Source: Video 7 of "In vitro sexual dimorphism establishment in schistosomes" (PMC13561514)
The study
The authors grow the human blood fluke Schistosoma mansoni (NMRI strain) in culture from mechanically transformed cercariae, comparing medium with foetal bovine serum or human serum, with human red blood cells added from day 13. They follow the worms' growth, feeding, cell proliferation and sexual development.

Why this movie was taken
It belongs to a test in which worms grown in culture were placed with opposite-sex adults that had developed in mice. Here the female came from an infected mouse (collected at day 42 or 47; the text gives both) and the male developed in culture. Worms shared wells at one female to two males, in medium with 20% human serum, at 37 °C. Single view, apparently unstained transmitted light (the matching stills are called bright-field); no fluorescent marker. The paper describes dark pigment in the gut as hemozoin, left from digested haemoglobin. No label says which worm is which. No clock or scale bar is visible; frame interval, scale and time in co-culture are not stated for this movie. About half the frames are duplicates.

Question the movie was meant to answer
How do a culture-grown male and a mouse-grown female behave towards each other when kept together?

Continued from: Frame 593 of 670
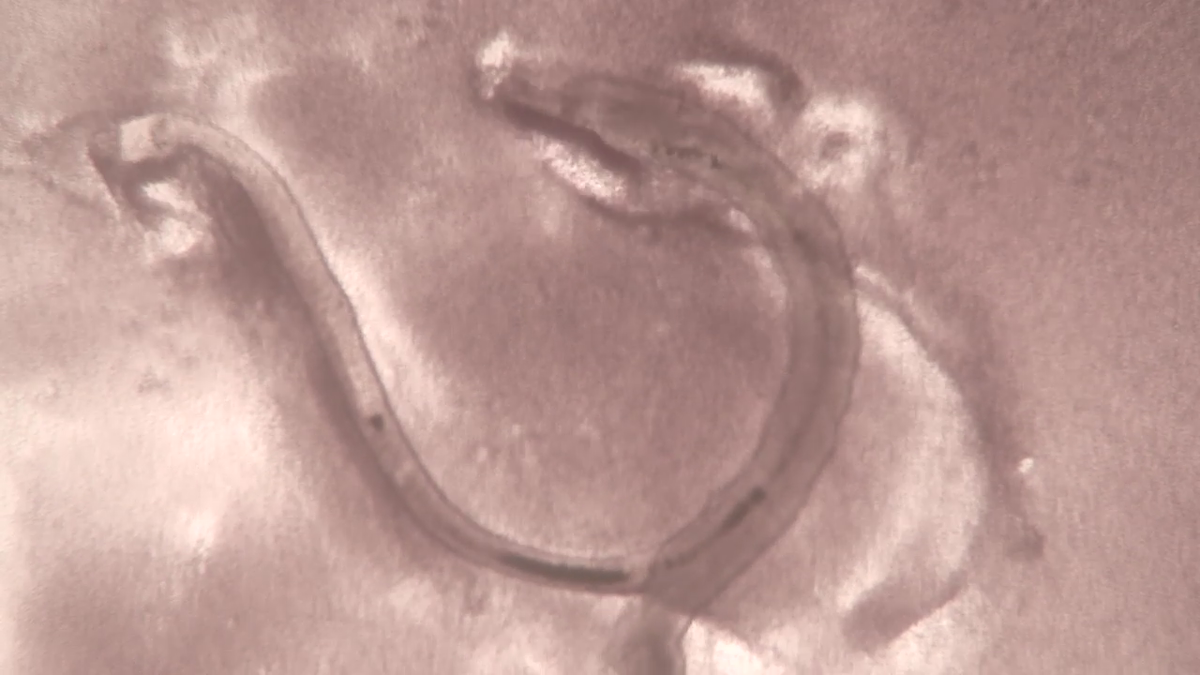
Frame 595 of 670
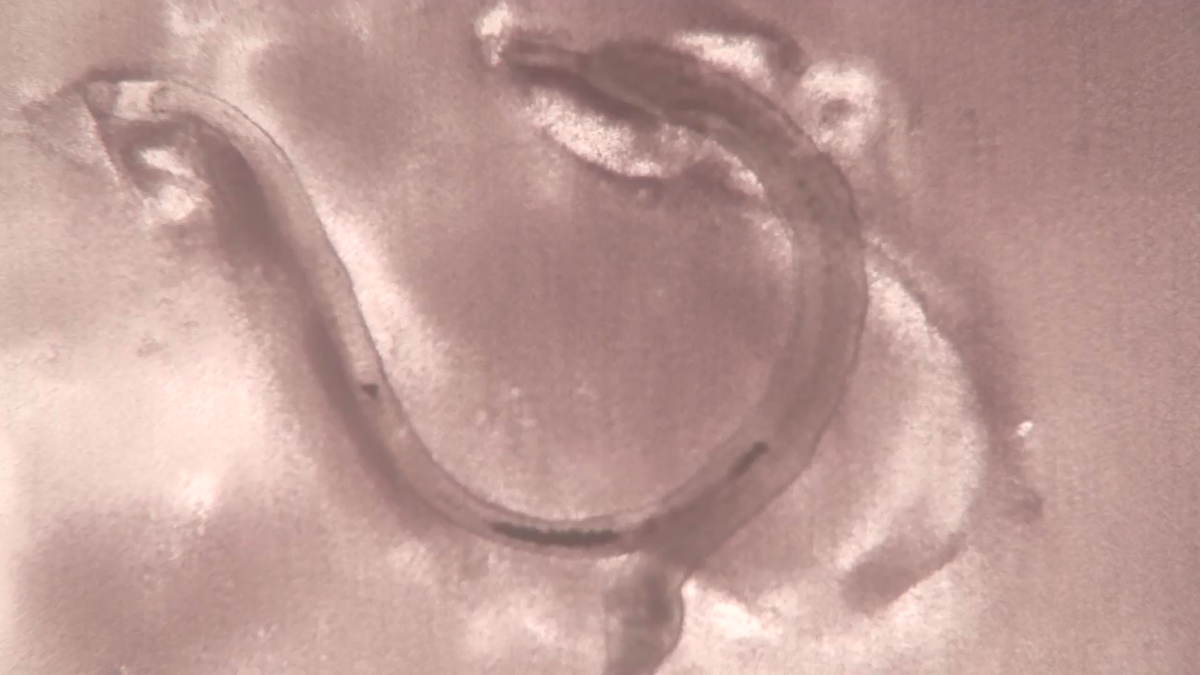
The male is reshaping his hind trunk while the rest of the embrace holds. After allowing for the field shift, his rear becomes narrower and darker and draws outward with the strand, and his arc bulges slightly the same way. Circular and dorsoventral body-wall muscle may be narrowing him, though a roll could look the same. The row of hemozoin granules there fades from view. The contents may have moved on, but rolling or focus is at least as likely.

The edge in the settled layer again stays with the background as his trunk leaves it, so it says nothing about his canal.

The female's plug stays at the junction and her gut speck barely moves relative to it, so she neither slips nor clearly shortens. The plug's edge turns scalloped again, suggesting local gut contraction without body shortening, although sharper focus may contribute. Her uncurled head end stays extended.

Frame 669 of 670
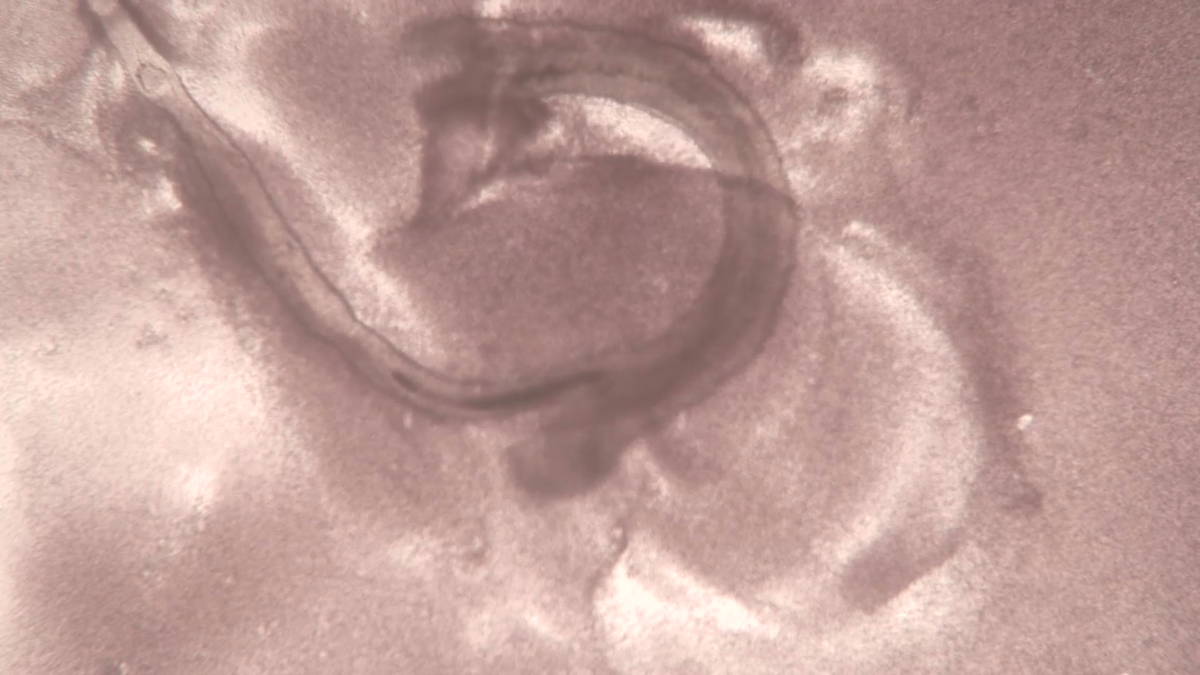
The male sweeps his hind body toward the female's free stretch and withdraws it, while keeping his front hold. His rear swings in quickly, narrows to a point that meets the outline of her free body, then turns blunt and pulls back into a broad, folded shape. Body-wall muscle probably drives this bending and reshaping; the contact could be overlap. No separate strand shows beyond the tapering end during the sweep. A pigment line and later a row of granules run along the inside of his hind trunk, so her hind body is probably enclosed there, with her tail inside the canal or pressed against his.

The female is probably shortening on both sides of the junction. Her gut speck and plug close to roughly half their earlier separation, and the hemozoin inside the male moves to the plug and merges with it, strongly supporting one gut. Gut transport or slight slipping could contribute. Her free body straightens and its edge turns wavy. As her head end extends further, the ring on it becomes a crisp circle, which strengthens its reading as her ventral sucker.

The male's head draws back, blurs and swings toward her far end late on. The embrace lasts to the end of the movie, though this cannot show whether it supports reproduction.

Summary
Schistosome pairing combines a muscular grip by the male with largely independent movement by each partner. The slender worm, probably the mouse-grown female, is apparently threaded through the body folds of the thicker, probably cultured male. They are already joined at frame 1 and still joined at frame 669. Elapsed time is unknown.

His trunk holds while his ends move: his tail crosses her course and lifts away (frames 261–365), his head uncurls and re-curls repeatedly (371–449), and his arc tightens (519–571). His hind body draws outward and folds (577–593), then sweeps toward her and withdraws (595–669). Body-wall muscle probably drives these changes. The edges he leaves behind stay fixed, so they are probably imprints in settled cells, not loosened canal.

Her free end is probably her head, since a ring like a ventral sucker lies just behind its tip (577–669). It emerges at his head end, the usual parallel orientation. She bends and uncurls it (583–593) and probably shortens her free body (497–571 and 595–669). A pigmented strand swings clear of his blunt tail and back (41–85, 199–237), so more of her probably left his hind end then; where her tail lies later is unresolved. Hemozoin lies along her gut and in line within his outline, and merges at the junction by 669, supporting one threaded gut.

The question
The movie answers this partly. Assuming the sexes are as they appear, the cultured male keeps a stable, probably true embrace with the mouse-grown female, heads at the same end, and both worms stay active. Frames 1, 261, 449, 573 and 669 show the hold surviving large changes in posture. Frame 573 best shows her entering behind his head, and 369–371 show his probable oral sucker free of her. The strand beside his tail at 253 and merging pigment at 669 support threading.

The movie does not show how they met, who initiated pairing, how long it lasted, or any insemination or egg laying. One pair, with no unpaired or mouse-male comparison, cannot show how normal or frequent this behaviour is.

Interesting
1. The female's hemozoin plug is longer, thinner and scalloped for long periods (about 190–500), then about a fifth shorter, thicker and smooth (513–573) as she shortens. That is the opposite of a gut pleated by a shortening body. Gut-wall contraction when scalloped, and packing of contents into relaxed gut when smooth, would fit; confidence is moderate because focus changes. Fixed-focus imaging of gut and body length, with a fluorescent meal, would test it.

2. Her visible gut pigment is sparse and broken. She may have fed little or emptied her gut since collection. However, worms in vitro are rarely seen voiding hemozoin unless shocked, and little is thought to pool at steady state [PMC4133383]. Her pale body could also reflect regression, because females moved from mice to culture shrink and lose vitelline tissue even when paired [PMC3283563]; but much of what is visible is probably her front end, and vitelline tissue lies farther back. Gut pigment and vitellaria could be tracked after collection, with and without red cells or a male.

3. The male's trunk holds while his head and tail move freely, suggesting regional muscle control. I am fairly confident of the behaviour, but not of its control. Higher-resolution imaging of muscle-labelled pairs, and local disruption of nerve or muscle, could test whether canal folds suffice and whether cultured males match mouse-grown ones.

